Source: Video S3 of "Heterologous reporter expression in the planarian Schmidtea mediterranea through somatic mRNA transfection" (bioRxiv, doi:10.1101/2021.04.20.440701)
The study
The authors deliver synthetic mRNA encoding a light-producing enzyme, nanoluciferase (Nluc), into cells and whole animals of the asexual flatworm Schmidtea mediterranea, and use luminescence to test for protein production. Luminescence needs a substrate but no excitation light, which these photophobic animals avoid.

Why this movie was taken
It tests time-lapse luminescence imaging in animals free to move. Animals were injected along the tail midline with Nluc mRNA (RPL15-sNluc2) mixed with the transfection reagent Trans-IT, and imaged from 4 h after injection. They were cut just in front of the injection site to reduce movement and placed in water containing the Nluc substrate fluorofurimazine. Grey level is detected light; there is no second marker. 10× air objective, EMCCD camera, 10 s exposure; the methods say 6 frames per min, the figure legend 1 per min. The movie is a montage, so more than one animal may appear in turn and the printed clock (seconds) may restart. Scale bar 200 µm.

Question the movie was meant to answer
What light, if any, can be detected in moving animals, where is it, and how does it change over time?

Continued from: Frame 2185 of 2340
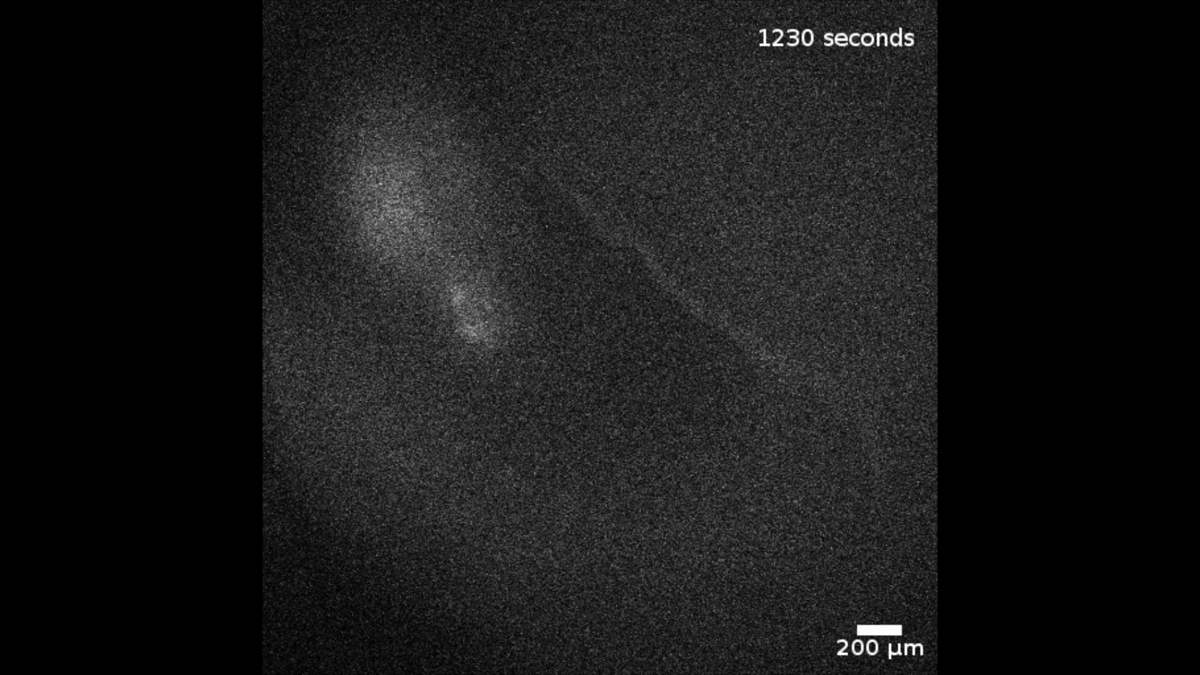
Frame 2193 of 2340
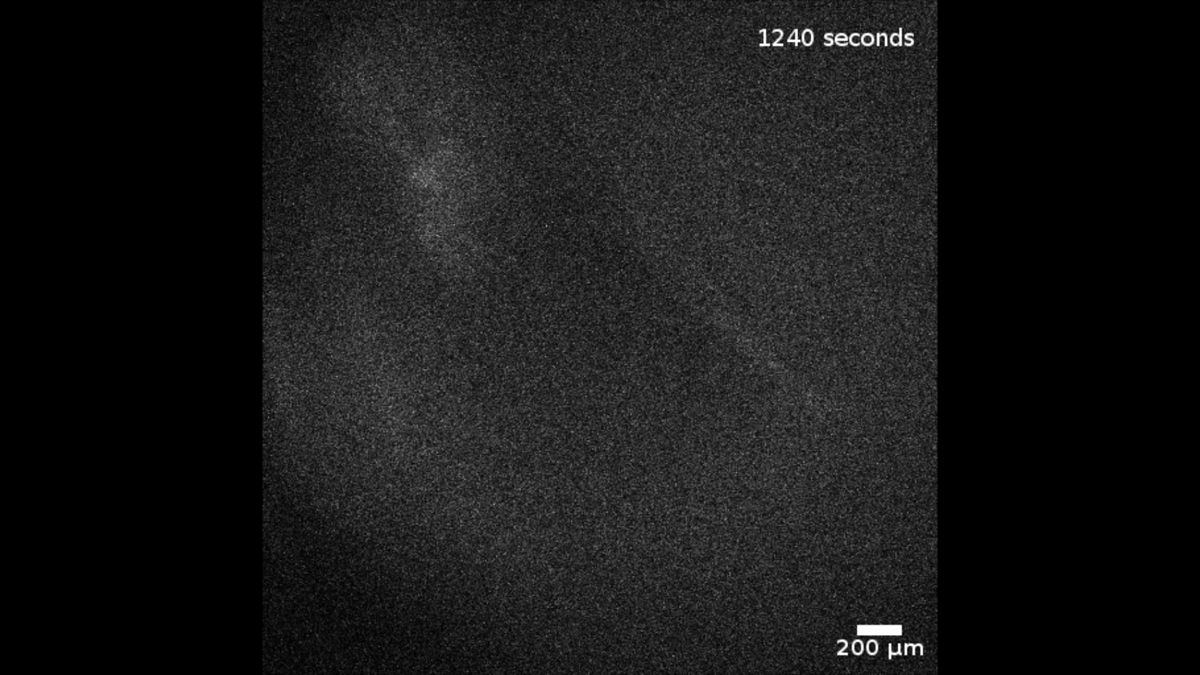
Worm 6 accelerates into what is probably its fastest burst so far, so the stretch at 1230 s now looks like the start of travel. If the brightest remaining glow is the compact focus and the faint haze ahead is the main patch, both have advanced about 0.5 mm in 10 s (roughly 50 µm/s), still 0.6 to 0.7 mm apart. The main patch moving only about 0.2 mm while the focus fades is possible, but leaves the haze ahead unexplained. The rear part of the visible margin keeps nearly the same line, as expected if the body slides along its own edge, while its front part bends outward. Body-wall muscle is probably extending or pulling the body forward, perhaps with cilia.

The focus is now a dim streak about 0.4 mm long, which favours motion over two separate groups of emitting cells. Spreading the same light along this path can explain much of the dimming without Nluc loss.

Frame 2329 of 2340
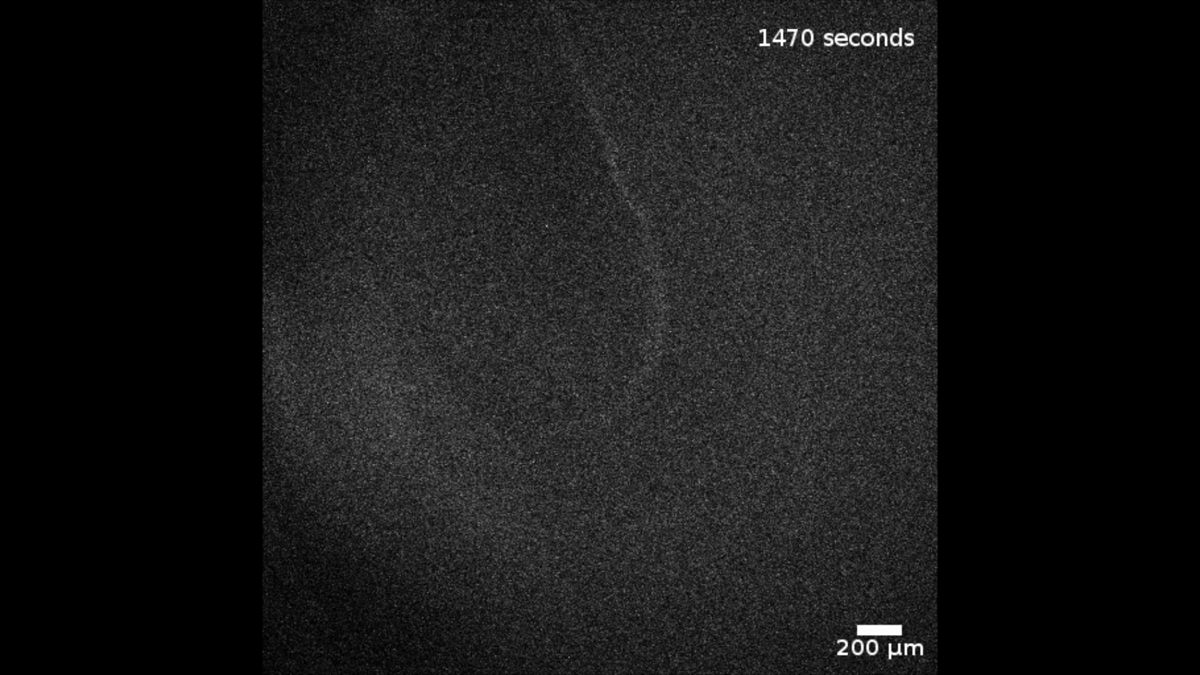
Worm 6's burst stops abruptly, and after a long pause two quick hops take its Nluc-rich tissue to the edge of the field. By 1250 s the streak has condensed into one compact focus near its leading end, with faint haze about 0.6 mm ahead. This supports fast travel and motion blur at 1240 s over two emitting groups. The focus drifts at about 1 µm/s from 1280 to 1420 s, jumps about 0.2 mm in 10 s (roughly 20 µm/s), pauses, hops again at 1450 to 1460 s and is nearly out of view by 1470 s. The rounded end follows by about half a millimetre and its margin curves inward, so it again behaves as a tail tip, probably drawn forward by longitudinal body-wall muscle.

The focus loses about half its light between 1260 and 1290 s while moving only about 0.15 mm, then holds steady until 1420 s. A step followed by a plateau fits altered tissue depth or shading near the field edge better than steady enzyme or substrate loss, which is not excluded; exit best explains the final fading. The tail left in view is darker than the water, so Nluc activity there is undetectable, consistent with local translation. The diffuse glow beside the body stays as the emitting tissue leaves, so it is not light scattered from that tissue; it is probably background substrate oxidation, though enzyme already leaked into the water would look the same.

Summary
Planarian tail fragments carried injected Nluc mRNA. Their cells probably took it up and translated it, and the enzyme then made light from fluorofurimazine. Six amputated animals appear in turn, labelled worms 1 to 6. Each already emits at its clock zero, about 4 h after injection, from a region roughly 0.5 to 1 mm long.

Worm 1 carries its glow to the field edge by 230 s and worm 2 carries its glow out of view by 170 s. Worm 3 moves in bursts, dims from 250 s as it nears the edge and is gone by 310 s. Worm 4 rocks, bends and turns, shortens by 520 s, lunges at about 30 µm/s near 570 s, and still emits at 630 s. Worm 5 creeps in bursts for 300 s. Worm 6 draws its rear forward at 590 to 610 s, recoils and extends twice at 920 to 1130 s, probably reaches 50 µm/s at 1240 s, stops by 1250 s, and takes its emitting tissue almost out of view by 1470 s.

Throughout, the light stays with its tissue. Body-wall muscle probably drives the bending and length changes, possibly with help from cilia. Dimming mostly accompanies movement, depth change or exit.

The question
Light is clearly detectable in moving animals (frames 97, 353, 489, 1029, 1197, 1681). It stays in one or a few tissue sites, near the midline in the five animals with both margins visible. It persists for minutes, and to about 1460 s in worm 6. Until the animals travel fast or near the edge it fluctuates without a steady rise or fall. Frames 1029 and 1681 show sites tracked through bending. At frame 2329 the tail stays dark after the emitting tissue leaves.

The movie answers where light is and how it moves clearly, but its change over time only partly: depth, motion blur and substrate access alter brightness. No uninjected animal appears, and the emitting cell types remain unknown. In the paper's Video S4, one freshly injected animal shows no local light for about 35 min on its clock, then a single spot that brightens over the next half hour or more. If substrate was present throughout, that supports new enzyme over substrate oxidising by itself.

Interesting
1. Worms 4 and 6 (frames 1029, 1681) share a broad patch and a compact focus 0.4 to 0.65 mm away, toward the probable tail tip. The focus could mark a needle track, a surface site or tissue that takes up mRNA well. The pattern is clear; its cause is a guess. Labelled mRNA, sectioning and Nluc staining with cell-type markers would test it.

2. Brainless fragments pause, lengthen, then draw the rear forward. This could be muscle-driven crawling generated locally. Amputation triggers scrunching, a muscular gait of rhythmic length changes, in other planarian work [PMC6894859], but the steps here are isolated and irregular, so they are probably not scrunching; 10 s exposures would also hide fast cycles. I am moderately sure of muscle and unsure of control. Infrared imaging of cut and intact worms, with cilia disabled by RNAi or nerve signalling blocked, would test it.

3. In worm 6 both sites brighten during two extensions, at 970 and 1090 to 1100 s, and the focus, but not the main patch, dims between them. Stretching may thin overlying tissue or improve oxygen or substrate supply. The link is suggestive but not general, because output fell during the stretch at 1230 s, when motion blur was strong. A co-injected, steady light source and controlled oxygen would separate these.

